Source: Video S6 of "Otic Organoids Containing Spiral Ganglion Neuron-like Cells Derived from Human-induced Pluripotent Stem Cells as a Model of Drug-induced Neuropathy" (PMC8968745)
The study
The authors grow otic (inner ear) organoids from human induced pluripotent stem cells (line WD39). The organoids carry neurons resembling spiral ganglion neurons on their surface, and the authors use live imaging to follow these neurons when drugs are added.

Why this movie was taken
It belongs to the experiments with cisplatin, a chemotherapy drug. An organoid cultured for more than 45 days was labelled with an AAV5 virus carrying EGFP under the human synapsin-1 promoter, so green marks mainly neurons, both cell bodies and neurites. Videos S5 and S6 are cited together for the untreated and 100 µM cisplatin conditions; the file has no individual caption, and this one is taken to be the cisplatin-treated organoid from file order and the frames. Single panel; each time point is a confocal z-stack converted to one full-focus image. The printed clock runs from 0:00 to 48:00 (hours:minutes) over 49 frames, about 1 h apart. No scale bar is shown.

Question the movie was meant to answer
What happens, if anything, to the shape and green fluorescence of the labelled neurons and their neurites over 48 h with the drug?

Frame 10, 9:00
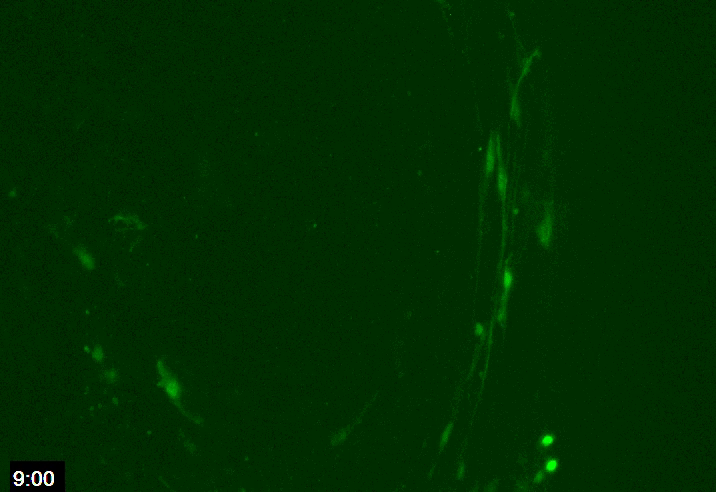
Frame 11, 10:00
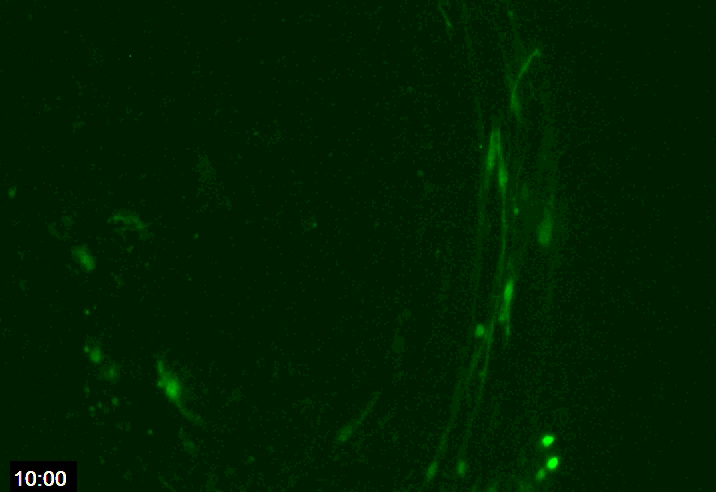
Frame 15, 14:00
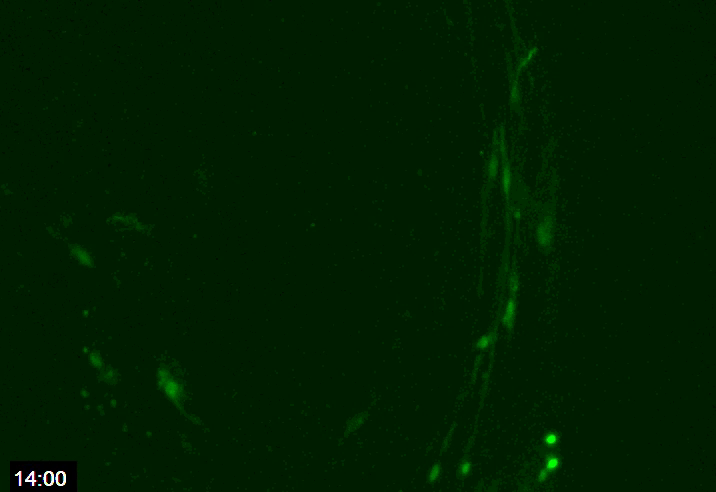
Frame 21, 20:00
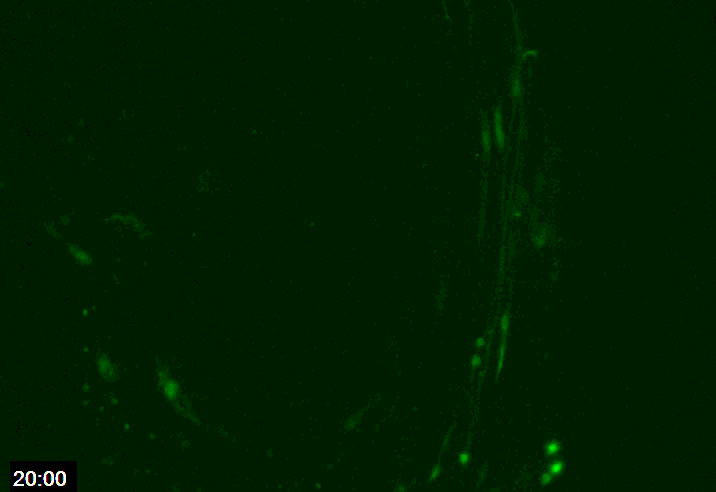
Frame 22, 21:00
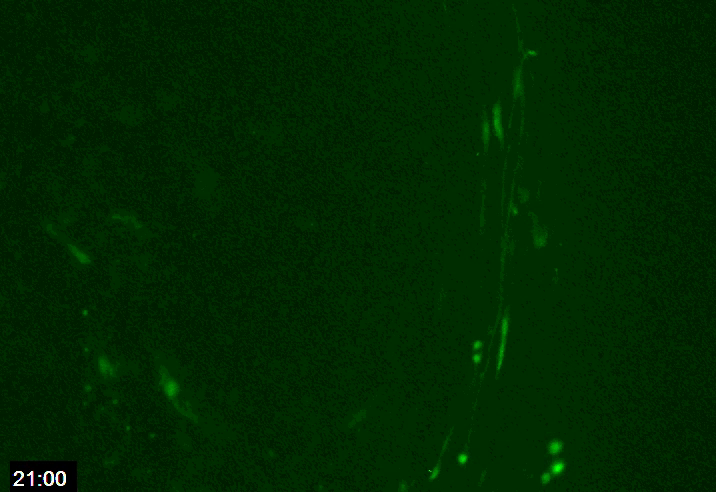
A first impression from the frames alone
Possible sister cells die almost together, roughly a day after they separate. Seen: one bright soma becomes two by 5:00 and the bodies move apart in opposite directions. The lower one contracts and turns lobed at 27:00-28:00, and the upper one is a ball with a fragment at 29:00, although they are then far apart with other cells between them. Known: sister cells in cultured lines can share death timing through inherited protein levels, and cisplatin adducts are most lethal in cycling cells. Inference: if 5:00 was a division, the near-synchronous death could reflect shared inheritance or arrival at the next cell cycle, so the most sensitive labelled cells may be cycling progenitor- or glia-like cells rather than mature neurons. Tracking of the upper cell past its neighbour is not certain, and one pair could match by chance.

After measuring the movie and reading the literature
One cell body becomes two; both later die
In one cisplatin-treated inner-ear organoid a single labelled cell body resolves into two that travel apart and both collapse about a day later within roughly 0-2 hours of each other, but other cells in the field collapse in the same hours, so the match is no evidence of kinship.

The tests that the inference needs could not be run or came out against it. No nuclear, cycle or cell-type marker exists in the movie, so division and identity are untested. The test that could be run, whether the pair dies closer together than other pairs, gives no support: by a fixed rule 14 of 44 non-sister pairs are as close (13 of 27 after dropping two objects without clear compaction), and by hand scoring 8 of 44.

The first reader did see correctly. In a tract of bipolar synapsin-EGFP cells under 100 µM cisplatin, one bright soma stays single from 0:00 to 4:00, lengthens at 4:00, and at 5:00 is two bodies divided by a thin transverse cleft. They travel apart, from 26 to 94 px in four hours. Relative to two left-side cells the total green signal is about the same before and after, and the lower body is thinner with a bit over half the earlier soma signal; relative to a third cell, itself dimming, it is not conserved. A division would look like this, but so would two cells stacked in depth, because each image is a z-stack collapsed to full focus. A faint narrow bump above the soma before the split keeps that reading alive, and no rounded mitotic figure is seen, though hourly frames could miss one. I put division at about 50%, from one event.

The upper body can be followed past its neighbour. The lower body turns lobed at 27:00, is in pieces at 28:00 and a ball at 29:00; the upper is a ball at 29:00. They are over 200 px apart by then. But cisplatin collapses several cells here at about this time: a cell on the far left, the authors' own cell 2 in Fig S9, compacts within 0-2 hours of both. One pair in such a wave says nothing about inheritance or the next cell cycle. The idea that the labelled cells were progenitors or glia is conjecture; the paper only leaves room for it, since 76.8% of EGFP-positive cells were MAP2-positive.

No split was confirmed in the untreated S5 or in S3 and S4, using a detector that finds the S6 event. Fig S9 crops catch the central soma as one at 4 h and two at 6 h, and the upper ball at 30 h, without comment. Correlated sister death under cisplatin is already known from 93 pairs in a colon cancer line (PMC6299096). What is left is a caution: one synapsin-labelled cell may have divided. A nuclear marker at 5-10 min intervals, with death-time differences from many sister and non-sister pairs, would settle it.

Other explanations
1. Two migrating bipolar cells stacked along the tract that part at 5:00, about 42%. For: several moving cells in the tract, depth collapsed, faint bump above the soma before the split. Against: bump is only 5-8 px wide, prominence about 7-17 grey levels. Conserved total is neutral, since stacked cells would also sum.
2. Fragmentation of one dying cell at 5:00, about 5%. Against: both bodies keep processes and move for about 24 h before collapsing.
3. Inherited death timing as a real contributor, under 10%: known in a cancer line (PMC6299096) but one pair cannot show it and the random-pair test does not support it.
4. Arrival at the next cell cycle, under 5%: no cycle reporter; PMC6299096 found no link between cycle stage at dosing and death in HCT116.
5. Synchrony made by imaging, under 5%: the background level jumps at frames 11, 22, 23 and 34, not at 28-30, and shape changes as well as brightness.
6. Tracking swap of the upper cell at its neighbour, about 10%.

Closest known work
PMC6299096 (opened), nearest: HCT116 cells given 12.5 µM cisplatin; apoptosis times of 93 sister pairs correlate (rho about 0.64), fates similar whether sisters divide before or after drug, not from proximity. Same: cisplatin, sister deaths, live tracking. Differs: proliferating cancer line with many pairs, against one uncertain pair in a human otic organoid. Left as new: only a possible division of one synapsin-EGFP cell there; nothing on death timing.
PMC6303304 (opened): sister time-to-death correlated under vincristine in leukaemia cells; other drug, suspension cells.
PMC3510051 (abstract only): fly mutant neurons re-enter mitosis without cytokinesis. PMC12866767 (abstract only): ototoxicity in human otic neuronal spheroids; no lineage in the abstract.

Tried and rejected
Shared timing beyond chance: tested twice, came out against (8 of 44 by hand, 14 of 44 or 13 of 27 by rule). Tracking swap: unlikely. Drift as cause of the split: no shift at frames 5-6. Pre-existing second soma: only a weak bump, not excluded. Signal conservation: holds for 2 of 3 reference cells, fails for the third. First split detector (link 14 px) missed the known event and was discarded; link 22 px finds it. S5 candidates rejected by eye. Automated following is unreliable after some cells vanish or merge (areas above 10,000 px); a check stops there, but its f30 step for the intact neighbour comes with a threshold-area change and may be false. Not possible from the file: nuclear marker, cycle reporter, cell-type stain, faster imaging.

